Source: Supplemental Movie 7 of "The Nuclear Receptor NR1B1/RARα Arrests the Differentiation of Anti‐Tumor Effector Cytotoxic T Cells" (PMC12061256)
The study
The authors use mice whose T cells lack RARα (RARα-KO) or over-express it (RARα-TG), and ask how RARα level affects CD8 T cells in tumours and engineered CAR-T cells.

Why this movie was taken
It belongs to a set of eight movies of an in vitro killing assay. Mouse tumour cells carrying human CD19 (B16 melanoma or MC38 colon carcinoma) were seeded in 96-well plates a day earlier; CD8 T cells with a CAR against human CD19, made from WT, RARα-KO or RARα-TG mice, are added at various ratios. The file does not say which tumour line, T-cell genotype or ratio is shown. Single panel, IncuCyte 10× transmitted-light images in grey. Red marks objects positive for a caspase-3/7 reagent (dying cells); a size threshold of 150 µm² is meant to exclude dead T cells. Images about hourly, printed clock 0 to 16 h. Scale bar 400 µm; field 1.75 × 1.29 mm.

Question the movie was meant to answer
Do caspase-positive tumour cells appear in this well, and if so when, where and how many?

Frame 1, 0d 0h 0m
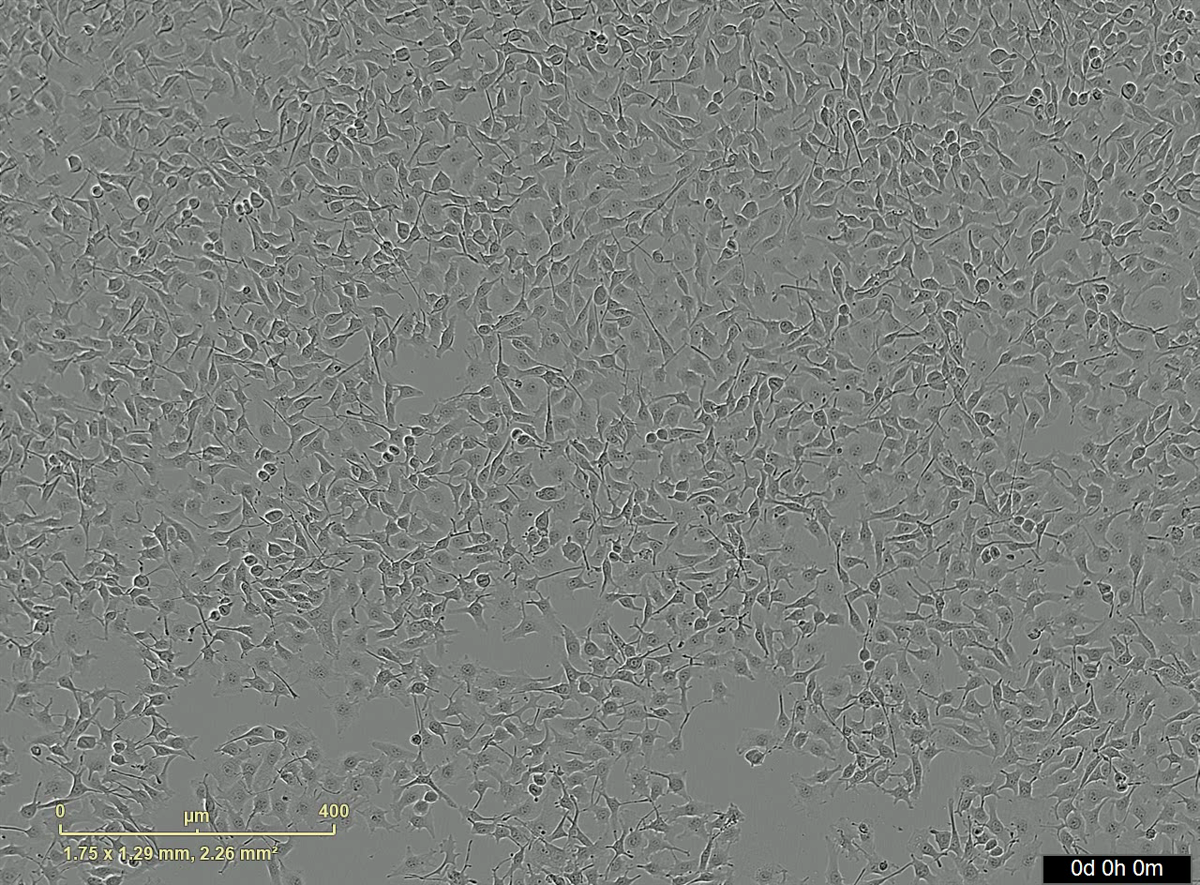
Adherent mouse tumour cells bearing human CD19 form the target layer here, and CD8 T cells carrying an anti-CD19 CAR are the intended killers. In CAR T cells generally, binding of CD19 clusters the receptor, the T cell builds a synapse, and it releases perforin and granzymes into the target. Granzyme B then activates caspase-3, directly or through mitochondria, while Fas ligand can reach the same caspases more slowly. The reagent reports that caspase step, so a mark would mean a cell has entered apoptosis, not which cell triggered it. The wider experiment asks whether RARα level in the T cell changes this killing.

At the start the tumour cells are healthy and well attached: they are flat, spindle-shaped or polygonal with long processes, have visible nuclei and nucleoli, and cover most of the surface apart from some cell-free gaps. The scattered round, refractile cells, some in pairs, are probably dividing, since the culture is a day old and still has room to grow. No cell carries a caspase mark, so this is a baseline without detectable apoptosis. I cannot pick out a clear population of small round T cells; they may be few, not yet settled, or hard to resolve at 10×. The spindly, branched shape would suit B16, but does not identify the line.

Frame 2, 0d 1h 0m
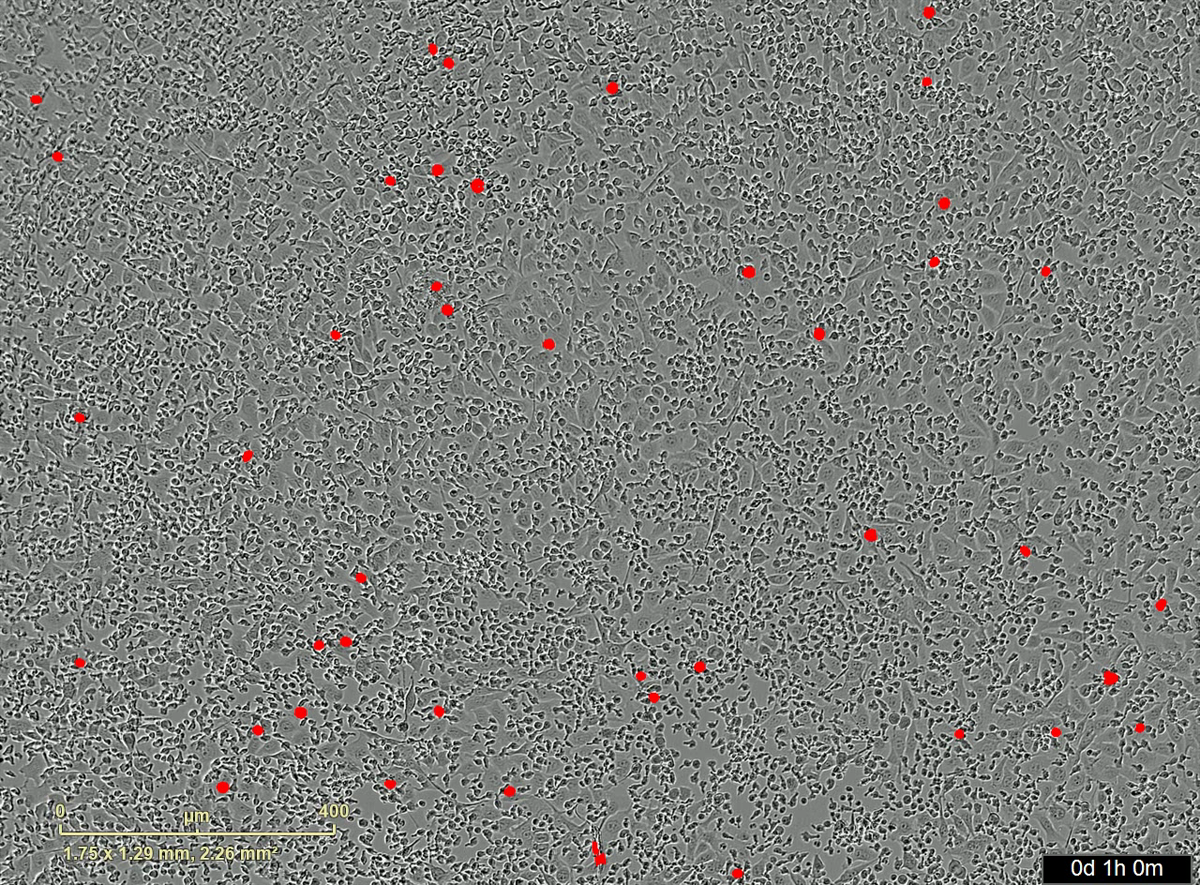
The CAR T cells have now reached the tumour layer, in thousands: small, dark cells that were absent an hour ago lie over nearly every tumour cell and in the former gaps, so the first frame probably preceded their addition. Many are angular or tapered rather than round, the polarised shape of activated, crawling T cells, and some gather in clumps, which could reflect target contact, T cell-T cell adhesion or uneven settling.

About 45 caspase-positive objects have appeared, scattered across the layer. Granzyme B can activate caspase-3 in a target within an hour, so some may be first kills. However, a companion well of the same set with no visible T cells shows about 30 marks at the same clock time, on debris and tumour cells. Most of the marks here could therefore be background that becomes visible once the reagent is present, with dying T cells from the inoculum as another source. Many tumour cells remain flat and spread beneath, with visible nuclei and nucleoli, so there is no widespread collapse yet. A continued rise, with tumour cells rounding up, would favour killing.

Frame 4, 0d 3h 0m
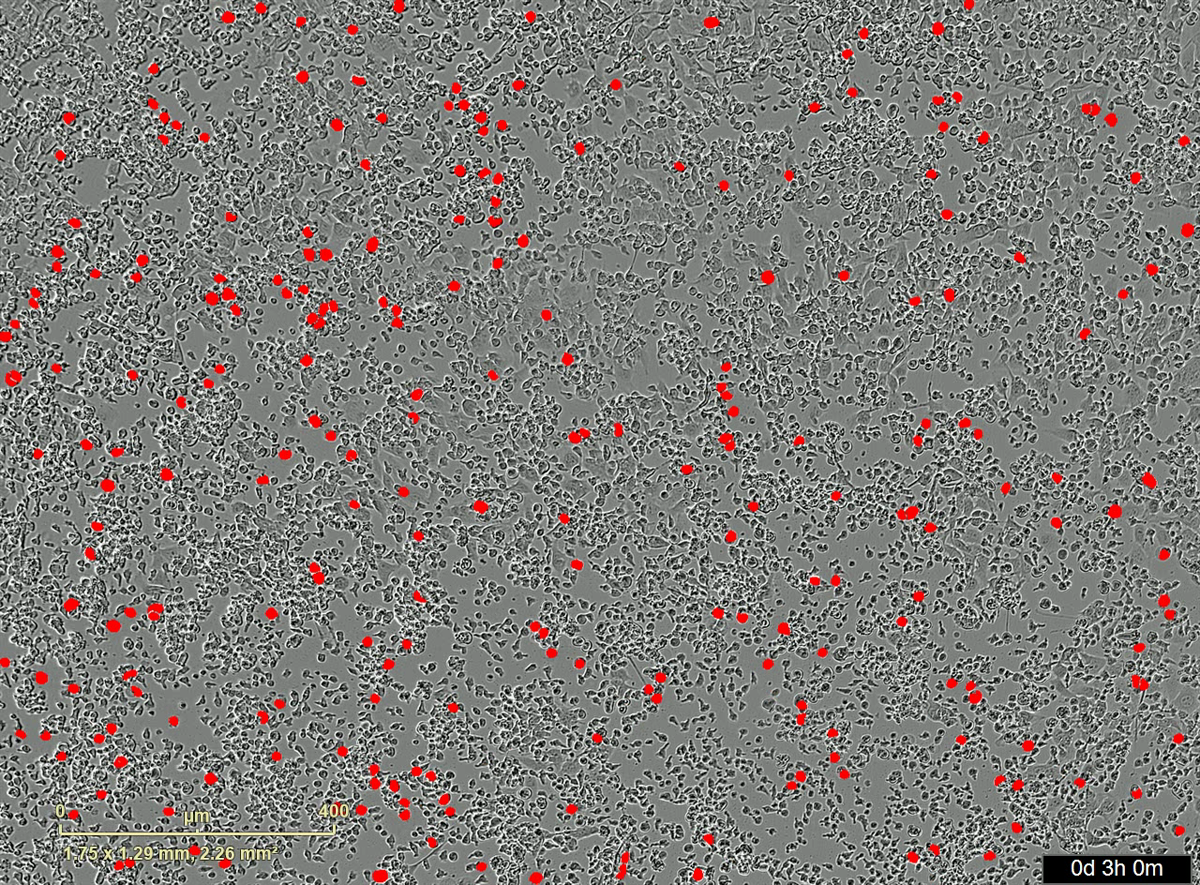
The tumour layer is now breaking up, which favours CAR T-cell killing over background or dead T cells carried in with the inoculum, since debris alone would not dislodge attached cells. Caspase-positive objects rise from about 45 to roughly 85 at 2 h, then triple to about 250 at 3 h. In that second hour the flat tumour sheet shrinks into islands covered by clustered T cells, and cell-free surface about doubles, from 6% to 12% of the field. In a companion well without visible T cells, the sheet stays spread and marks dwindle over the same hours. In apoptotic cells generally, caspase cleavage of ROCK1 drives forceful contraction (PMC8087448), which together with loss of adhesion lets a cell let go; that probably happens here.

The speed fits granule killing by many T cells in parallel. More tumour area is lost than the marks seem to explain, so some targets may be retracting before the reagent scores them, or dying by perforin lysis with little caspase activity. T cells in the gaps remain angular and polarised, so many are probably still alive and searching. Some flat tumour cells survive, and individual marks under clusters still cannot be assigned to target or T cell.

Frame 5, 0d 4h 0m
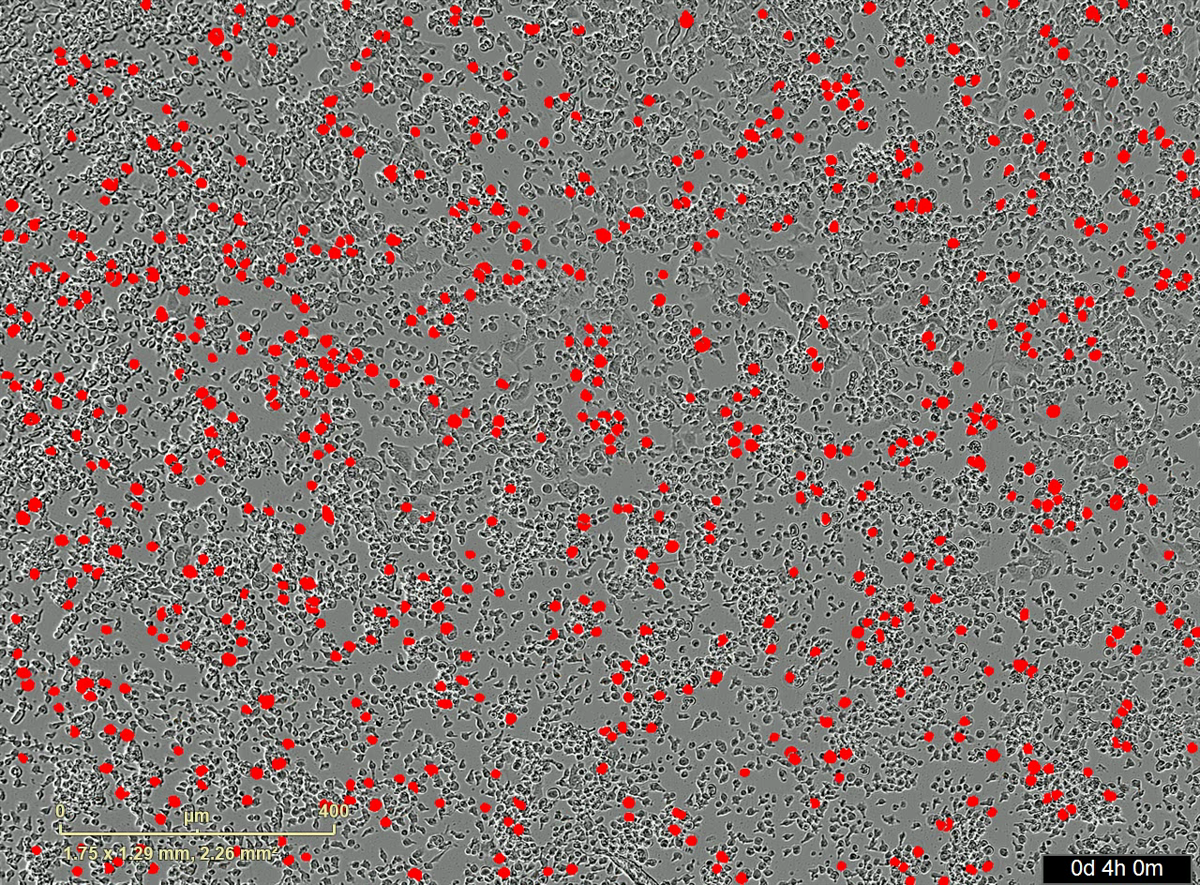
The CAR T-cell attack is still accelerating: caspase-positive objects increase about two and a half times in this hour, from about 250 to roughly 630, a larger gain than in any earlier interval. Cell-free surface hardly grows meanwhile, so caspase activation seems to be catching up with the loss of tumour area seen at 3 h, which supports the idea that some targets retract before the reagent scores them. Delayed caspase activation in cells hit earlier, plus fresh hits by the same or other T cells, could both feed this rise.

Many of the broad flat tumour cells persisting mid-field at 3 h have shrunk to small angular remnants, but patches of flat, pale, mostly unmarked cells remain, so killing is incomplete. Marks gather in and around the T-cell clusters. A few large, round, pale, unmarked cells may be swelling from membrane damage, or simply rounding up. Most T cells crossing the gaps are unmarked and still polarised, so widespread T-cell death is unlikely, although some clustered marks could be dying T cells.

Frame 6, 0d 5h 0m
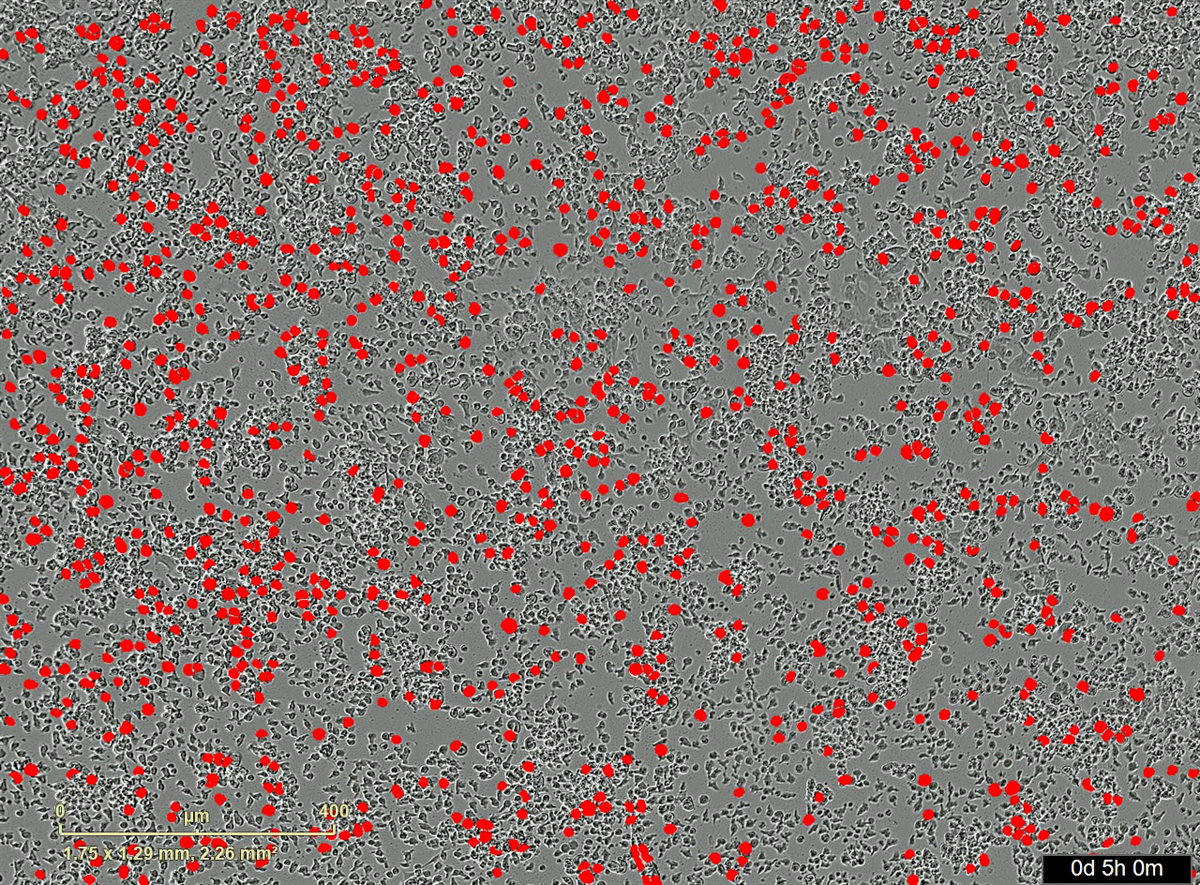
The CAR T-cell attack continues at a high rate but no longer accelerates. Caspase-positive objects rise from about 630 to roughly 950, a gain slightly smaller than the previous hour's. Each T cell takes time to detach and re-engage after a hit, and intact targets are becoming scarcer, so a plateau in the killing rate would be expected; the marks are also cumulative if dead cells stay in place.

The new marks lie mostly in and around T-cell clusters, which look more compact, with cleared surface between them now about 15% of the field. Activated CD8 T cells in tumours adhere to one another through LFA-1 and ICAM-1 (PMC6143661), so clusters may now hold dying targets, debris and T cells together. Killing is still incomplete: a few patches of flat, pale, mostly unmarked tumour cells persist mid-field. Most isolated T cells remain unmarked and tapered.

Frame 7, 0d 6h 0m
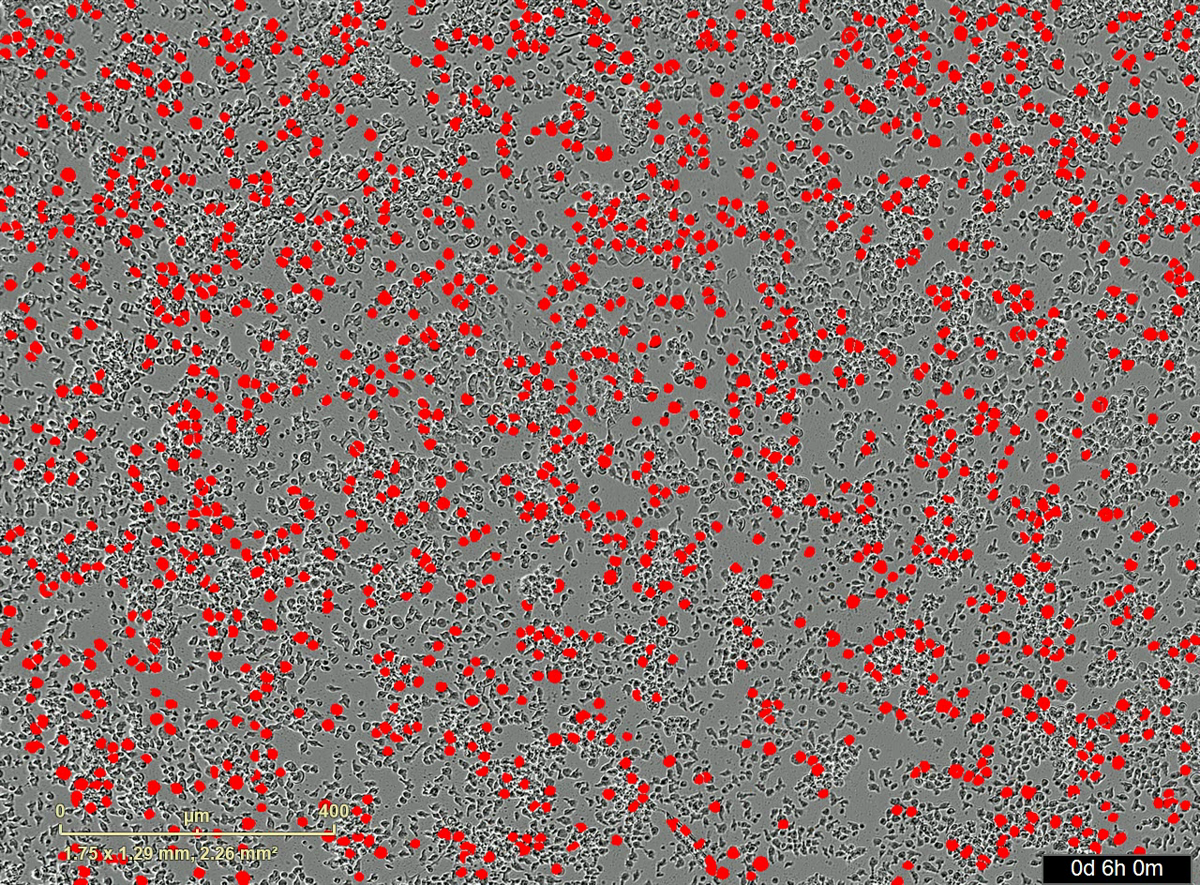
The CAR T cells keep killing at a roughly steady pace: caspase-positive objects rise from about 950 to around 1,270, a gain close to that of the previous two hours. This supports the plateau in rate suggested at 5 h, but the reaction is not yet exhausted. Apoptosis is now more even across the layer, with many more marks in regions that were sparsely marked an hour ago, so killing is probably proceeding in many separate contacts rather than spreading from one focus.

Most marks still sit in or beside clusters of T cells and rounded cells, separated by bare surface. A few elongated, flat, pale tumour cells persist mid-field, unmarked although marked cells lie close by; they may have escaped a productive synapse, need further hits, or not yet show caspase activity. Many T cells remain tapered and unmarked, though activation-induced T-cell death could contribute some clustered marks. Hourly sampling cannot link individual killers to victims.

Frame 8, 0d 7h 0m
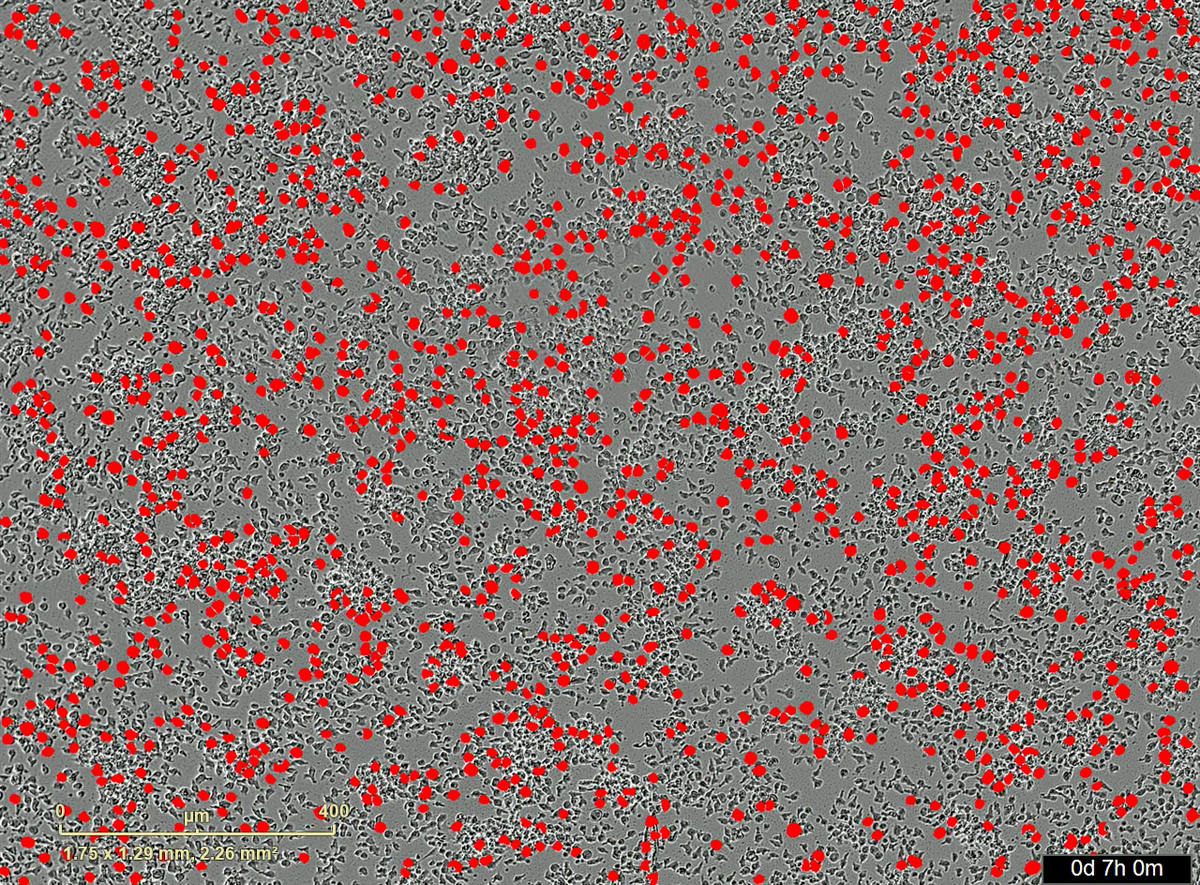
The CAR T-cell attack now slows sharply: caspase-positive objects go from around 1,270 to roughly 1,330, a net gain of about 60 after more than 300 in each of the preceding three hours. Scarcity of intact targets is the likeliest reason. The flat, pale tumour cells that persisted mid-field have largely lost their spread outline, and marked cells now lie in that area, so most of these survivors have probably been engaged too.

Larger T-cell clusters remain recognisable, but the marks within and around them are rearranged. Dying cells are probably loosely attached and moved by neighbouring T cells, while some may fragment, lift off or lose signal. The count is therefore a balance of new caspase activation and loss rather than a strict running total, so a small gain need not mean killing has nearly stopped. Many unmarked T cells remain tapered between clusters, so wholesale T-cell death is unlikely to explain the slowdown.

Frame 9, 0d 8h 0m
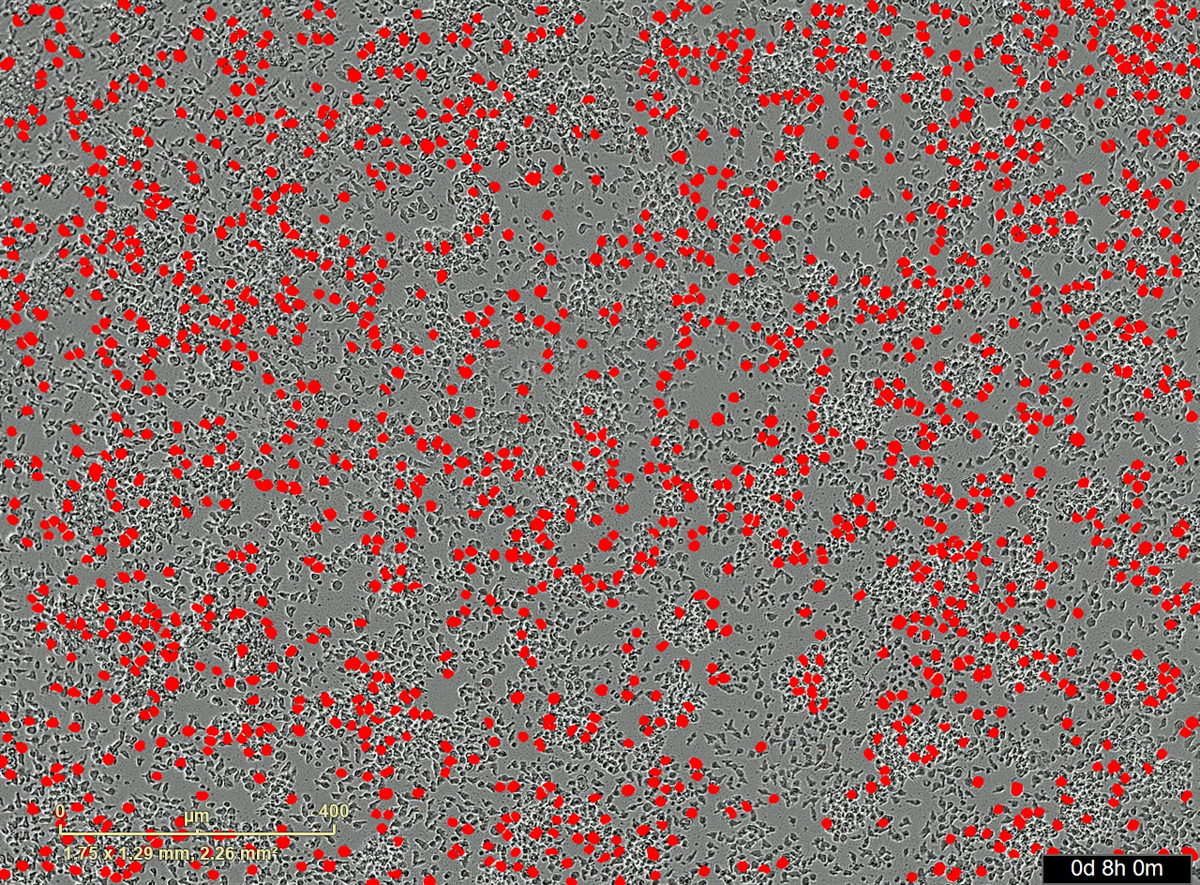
The CAR T-cell attack has reached its plateau: the caspase-positive count is about 1,330-1,360, with no clear gain after the slowdown at 7 h. Most accessible targets have probably been engaged, so fresh caspase activation now roughly balances loss through fragmentation, detachment or signal decay. The imaged field has moved by about 110 µm in this interval, as it has in a companion well, so the apparent jump of clusters is not T-cell migration; individual marks cannot be followed across the hour, and a steady count could hide considerable turnover.

Several dense T-cell clusters now carry few marks, while others remain heavily marked. This suggests that some are held together mainly by adhesion between living T cells, with their dying targets already broken down or displaced. A few large, round, pale cells remain unmarked; membrane-damaged swelling is still possible, but simple rounding could look the same. Faint flat patches mid-field may be surviving tumour cells or adherent remnants, so clearance is not proven complete. Most T cells between clusters remain tapered and unmarked, which argues against exhaustion of the killers by mass death.

